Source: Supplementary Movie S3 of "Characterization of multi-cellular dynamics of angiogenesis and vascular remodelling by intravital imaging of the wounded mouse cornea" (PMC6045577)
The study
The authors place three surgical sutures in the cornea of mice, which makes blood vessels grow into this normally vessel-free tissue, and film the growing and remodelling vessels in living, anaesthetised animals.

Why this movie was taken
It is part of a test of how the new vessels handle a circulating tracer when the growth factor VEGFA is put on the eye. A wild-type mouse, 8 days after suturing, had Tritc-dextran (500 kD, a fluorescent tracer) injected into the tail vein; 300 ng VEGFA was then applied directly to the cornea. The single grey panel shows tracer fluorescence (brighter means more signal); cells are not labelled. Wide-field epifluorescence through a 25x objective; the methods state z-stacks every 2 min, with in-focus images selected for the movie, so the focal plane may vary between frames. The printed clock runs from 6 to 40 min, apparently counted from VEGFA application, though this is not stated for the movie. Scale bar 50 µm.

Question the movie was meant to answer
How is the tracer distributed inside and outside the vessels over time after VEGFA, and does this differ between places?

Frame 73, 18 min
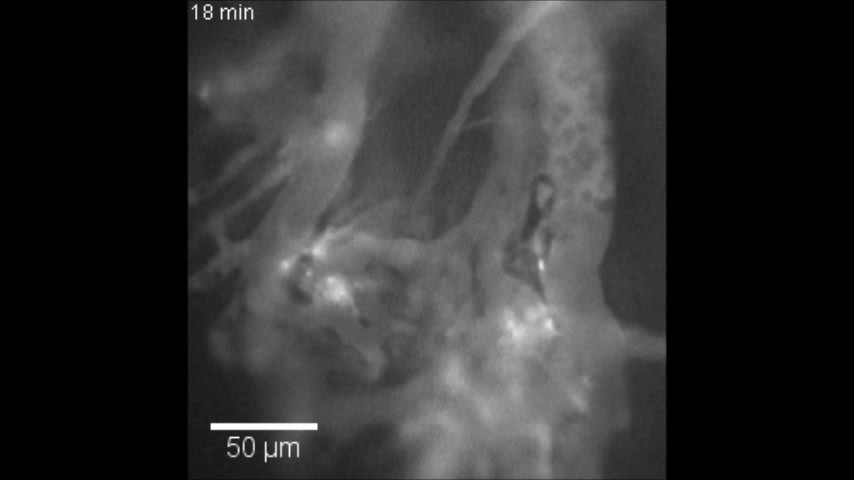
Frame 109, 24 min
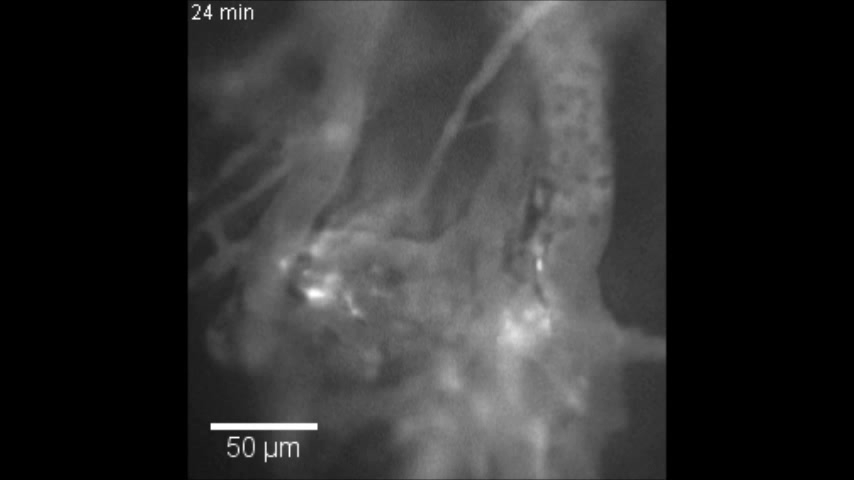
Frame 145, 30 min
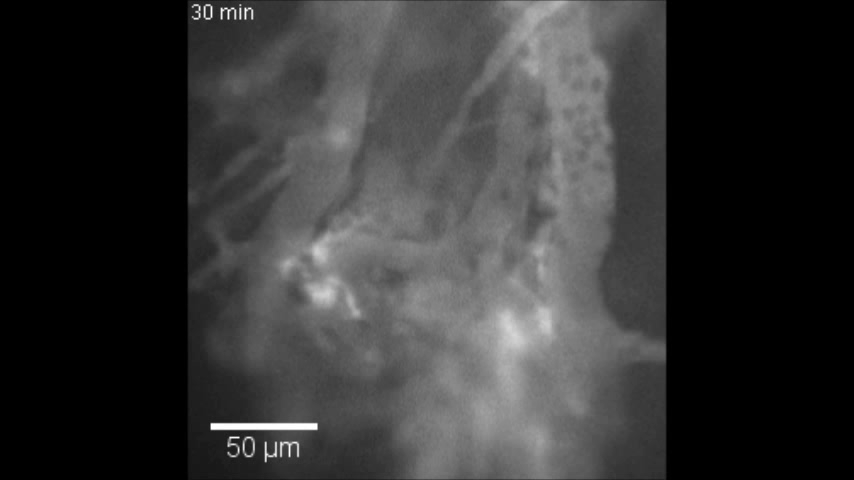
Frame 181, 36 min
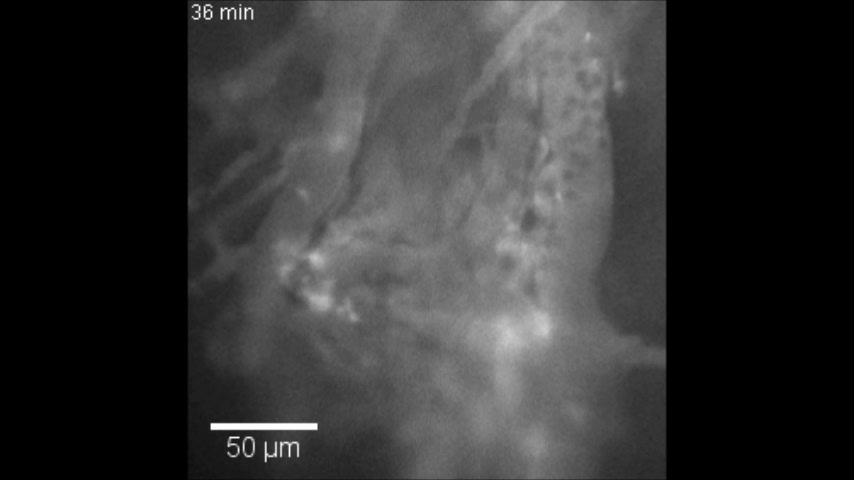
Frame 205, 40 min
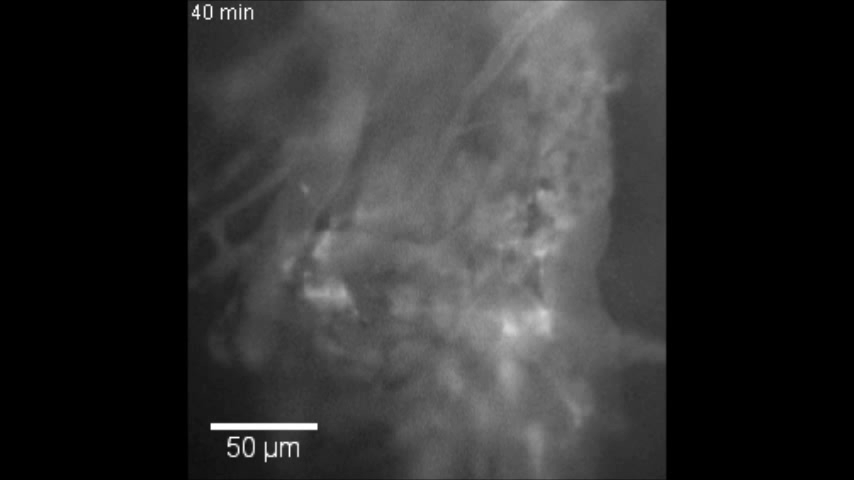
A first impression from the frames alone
A dark sleeve separates the vessel wall from the tracer-filled stroma. Seen: a band about 5 µm wide stays darker than both lumen and haze along the left trunk and becomes clearer as the surrounding stroma fills (24-40 min); a similar line follows the plexus edge. If this wall were the source, tracer should be brightest beside it. Inference: a mural-cell or matrix layer excludes 500 kD dextran, and stromal tracer arrives from elsewhere, so the wall bordering the cloud may not be the wall that leaks. Different depths of vessel and haze, or an optical edge effect, could also produce a dark line.

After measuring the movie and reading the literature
A dark sleeve beside one leak-bathed corneal vessel
As leaked tracer fills the mouse cornea after VEGFA, a strip a few micrometres wide along one side of one large new vessel stays dimmer than both the blood inside and the tissue outside; this suggests a layer holding less tracer, but the movie cannot say what the layer is or where the tracer came from.

New corneal vessels leak when VEGFA is put on the eye. The first reader noticed that, as tracer fills the tissue, a thin strip along the left trunk stays dark, and inferred a layer that keeps large dextran out and a leak from elsewhere. Only optical sections, wall markers and a second tracer could settle the cause; none exists here.

The strip is real in the pixels. The movie holds 18 distinct images. At 34-38 min the stroma outshines the strip in 113 of 161 rows along the trunk: all 80 of the lower half, 32 of 80 above. It is absent before the haze in the middle stretch and deepens to 25 grey levels there. It lies a few micrometres outside a lumen edge that does not move. It is not black: its floor nearly doubles, and it is shallower again at 40 min.

It is not a general feature. Of five haze-bordered edges, one shows it clearly and the plexus edge partly (49 of 128 rows). Three edges gained no such strip (0 of 296 rows), and at the right trunk an existing gap filled in. This narrows the claim to one vessel, and also argues against an optical effect common to all edges.

Could optics still explain it? Depth does not follow sharpness. In a simplified wide-field model none of 16 settings without a sleeve reaches the observed depth, while 4 of 12 with one do. Blood shadowing deeper haze makes a rim in one setting, but should brighten the lumen, which mostly stays flat or dims. I favour a real tracer-poor layer, at about 60%; the model's depths are assumed.

What the layer is remains untested. In this model mural cells cover arterioles and not venules, but nothing identifies this trunk. Matrix or a flanking cell would look the same.

The source argument is weaker. A layer holding little tracer would look dark even if tracer crossed it. The tissue brightens slightly earlier on the left-trunk side, near a corner the paper marks as a leakage site. Corner and trunk wall both remain possible.

The other two movies have no leaked tracer, and the PBS panels little haze. The paper's 50-min picture still shows the line, unremarked. The paper reports plexus-first leakage, and skin studies report resistant arterial vessels. What is left as new is one visible strip, at one vessel, in one animal.

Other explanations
1. Shadow: blood absorbs light from deeper haze and dims a rim. About 15%. For: gives a valley at about 2.5 um in one setting and up to 0.17 of the stromal rise. Against: too shallow; lumen should brighten by 0.36-0.8 of the stromal rise but is flat or dims at three of four heights; no new valley at the large right trunk.
2. Depth mismatch or optical edge without a real gap. About 12%. For: a crude one-dimensional test with strongly blurred haze gave a dip; this vessel and the haze may lie at different depths. Against: no dip in the cylinder model, no link to sharpness, absent at three other edges.
3. Haze simply has not reached the wall yet. About 10%. For: deficit falls at 40 min. Against: line still there at 50 min in Fig. 6C'; band and stroma rose together at first.
4. Lumen narrowing or sharpening: <3%.
5. Nature of a real layer: mural cells, basement membrane or compacted collagen, a flanking unlabelled cell or unperfused vessel. Cannot be separated here.
6. Source: the wall itself could leak. A layer with low tracer capacity looks dark even with tracer crossing it. Half-rise is a little earlier on the left-trunk side (15-16 min at x=375, 18-20 at x=420 in three of four well-filled rows, equal within 1 min in the fourth), which fits the bright corner at the trunk's foot or the trunk itself. This speaks against a distant source on the right; 'arrives from elsewhere' is not established.

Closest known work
PMC6045577 (source, opened): same movie; plexus leaks first; arterioles mural-covered. No sleeve described in passages read.
PMC6048163 (opened, passages; nearest in method): ear skin, VEGFA leakage of large dextran from capillaries and venules lacking Claudin5-GFP. Same: leakage depends on vessel type. Differs: no tracer-poor layer in passages read.
PMC9348850 (opened, passages; nearest in idea): arterial endothelium resists histamine leakage of 2000 kDa dextran even with Claudin5 largely lost. Same: a large vessel need not be the source. Differs: histamine, skin; no sleeve in passages read.
PMC6443864 (abstract only): Akt1 loss, leakage with poor mural coverage.
PMC11291892 (abstract only): brain periarterial spaces fill with dextran, the opposite picture.
Left as new: only the visible tracer-poor strip at one trunk edge.

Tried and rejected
Sharpening halo: rejected. Lumen retraction: rejected, edge fixed. Focus as driver of depth: r = 0.03. A general feature of haze-bordered vessels: rejected, 1 clear and 1 partial of 5 edges. Trunk texture as an artery/vein clue: weak, dropped (0.033 against 0.032 at 6 min). Tracer front as proof of another source: half-times too close and confounded by a bright out-of-focus spot. First 1D blur test gave a dip; the cylinder model did not. Nine searches found no report of this sleeve.

